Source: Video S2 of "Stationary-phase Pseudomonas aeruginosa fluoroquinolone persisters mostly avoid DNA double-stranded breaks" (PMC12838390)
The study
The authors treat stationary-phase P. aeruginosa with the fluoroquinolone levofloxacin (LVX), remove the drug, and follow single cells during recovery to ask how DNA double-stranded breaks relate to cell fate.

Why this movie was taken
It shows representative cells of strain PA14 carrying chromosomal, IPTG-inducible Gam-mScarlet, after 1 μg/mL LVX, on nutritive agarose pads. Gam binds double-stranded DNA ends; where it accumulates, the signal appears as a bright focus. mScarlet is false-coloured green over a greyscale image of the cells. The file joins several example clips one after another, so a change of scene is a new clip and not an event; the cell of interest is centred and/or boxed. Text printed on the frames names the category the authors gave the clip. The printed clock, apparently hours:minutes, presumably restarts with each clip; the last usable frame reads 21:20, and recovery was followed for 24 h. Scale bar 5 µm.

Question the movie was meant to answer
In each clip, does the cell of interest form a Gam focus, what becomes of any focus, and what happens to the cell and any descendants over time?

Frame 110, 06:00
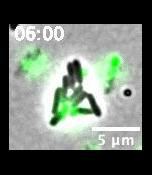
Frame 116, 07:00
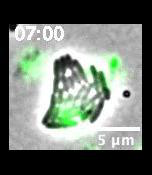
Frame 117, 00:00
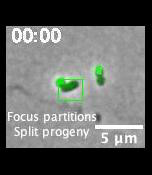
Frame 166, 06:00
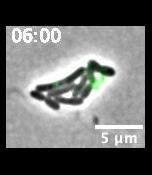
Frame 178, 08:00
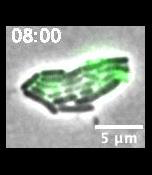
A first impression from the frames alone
Rods with almost no visible Gam leave bright, large Gam clouds within one 10-minute interval of lysis. Seen: phase-dark rods with near-zero Gam-mScarlet lose their dark body and a bright patch appears between consecutive frames. Dark founders display Gam well earlier, so simple masking by a dark body is unlikely. Simple release should dilute the signal rather than raise it. Inference: either a burst of reporter synthesis precedes death, or the fluorophore is dim inside the cell (pH, quenching, immature or low-oxygen chromophore) and brightens on release, or Gam concentrates on released DNA. Each option would also mean that a 'faded' focus in a living cell is weak evidence of repair.

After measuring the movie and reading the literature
Many bursting dark cells leave bright red-channel clouds
In 11 of 13 bursts followed closely in two movies, a drug-damaged Pseudomonas cell left a sudden bright patch within ten minutes, and in 8 of 13 the patch held at least twice the light that could have been hidden in the cell under the display limits tested; what makes it bright is unknown.

The deciding tests cannot be run on these files. There is no raw mScarlet channel and no movie of reporter-free, mScarlet-only or dye-free cells bursting. Cause is therefore untested.

What is seen holds up. After levofloxacin many P. aeruginosa cells elongate, fade and burst. Of 13 bursts followed in the two movies, 11 left a sudden bright patch within one 10-minute step. In 8 of 13 the light rose at least twofold even allowing 200 hidden grey levels. The clearest cases are a PA14 rod that goes from 1.7k to 81.9k units, 6.5 times its own total at time 0, and a PAO1 filament that goes from no displayed signal to 254k, 22.6 times its time-0 total. Ghosts in the same fields stay steady, so the display was not rescaled.

Other bursts go against a general rule. In clip 5, three dark rods lyse with small gains or no clear new cloud, none showing more than the founders held. The cropped top-right rod is compatible with near-conservation, and a short bright neighbour loses signal. Thus 0 of 5 clip 5 bursts are robust gains. The claim is limited to some bursts in other clips. The 29-event census was selected for gains and gives no rate.

In the six events measured for shape, 64-87% of cloud pixels lie outside the former body, and in three a blob sits beside a weakly lit envelope. After about 70 minutes five of six keep at least 85% of their signal; one lost 43% in 10 minutes. I infer, without a DNA marker, that the light is held in an ejected DNA-rich plume.

Its source remains open. A non-reporter, DNA- or lysate-associated signal is possible: the same laboratory's earlier near-identical assay used propidium iodide. But the present Methods list none, and uneven clouds fit a stain poorly. Captured Gam-mScarlet, or reporter that is dim in living cells, are alternatives. A large dim pool is hard to supply without inducer in the pads (inference). Most clouds do not keep rising as slow maturation would predict, though two events build over two or three frames.

The paper displays one such event in Fig 1D as 'cell dies' and scores explosive lysis, without discussing brightness. Figs 2, S1 and S2 add nothing on it. Explosive lysis after levofloxacin is known from the same group. What is left is a measured excess in 8 of 13 bursts. The first reader's further claim, that faded foci are weak evidence of repair, is not shown: it needs the dim-reporter option to be true.

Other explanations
1. Reporter dim or immature in living cells, brightening on release (25%). For: live cells fade while ghosts in the same fields do not; a still-bright cell does not brighten (one case); variable gain is easier to explain than with a dye. Against: would need 5-22x the founder's time-0 content in some cells. For slow maturation alone: red-protein half-times are tens of minutes (mLychee 36.4, mScarlet-I3 21.5; mScarlet-I not found there), and most clouds are flat or fall after the jump, but two events rise over two or three frames.

2. Synthesis burst before death (10%). For: pyocin reporters brighten progressively before explosion. Against: rods dark 10 min earlier; no inducer listed in pads. Untested.

3. Display, merge, focus or processing (15%). Against: steady ghosts and the offset scan in 8 of 13. Open: raw channel and z-stacks missing.

4. Simple release of visible or display-hidden reporter. Not excluded in clip 5 (0 of 5 robust gains); insufficient for the 8 of 13 under a linear offset up to 200.

5. Other or mixed causes (10%).

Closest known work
Nearest: PMC10896071 (opened by keyword). Same laboratory; levofloxacin-treated stationary PAO1 and PA14 filament, form spheroplasts and lyse explosively, RecA-dependent. Same lysis and near-identical pads; differs in declared propidium iodide and imaging during treatment.

PMC4834629 (opened by keyword): explosive lysis, induced by ciprofloxacin, leaves eDNA with co-located CFP; exploding rods often long. Differs: declared eDNA stains; passages read give no before/after CFP.

PMC8609362 (opened by keyword): pyocin GFP rises before explosion, debris left. Differs: bright before lysis.

PMC4353708 (opened by keyword): colicin reporter falls on lysis, opposite sign.
PMC12002091: maturation times only. PMC10703435: not informative.
PMC3809393 (Gam-GFP): search listing only, not opened. PMC12407917 (preprint): unavailable.

Left as new: only the measured excess of red-channel light over the visible reporter in 8 of 13 bursts of Gam-mScarlet cells; lysis and persistent release sites are known.

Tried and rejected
- Per-frame contrast rescaling: same-field ghosts steady.
- Signal hidden below the display floor: insufficient in 8 of 13, but not rejected for clip 5.
- Masking by dark bodies: green is visible in dark bodies.
- Clip 3 drop at 139-140: removal of the authors' green box.
- Slow cloud growth in clip 5 as proof of maturation: area grows, peak does not; clipping can mimic gain.
- My earlier wording that the effect belongs to long, faded, exploding cells: narrowed; three dark clip 5 rods gave small or no clouds.
- Gain-selected census (29 events) as a rate: rejected as circular.
- Phase-first census as a rate: rejected; colony movement mimics loss of a body.
- Literature searches for brightening on lysis, lysed-cell autofluorescence and eDNA-bound Gam: no match.

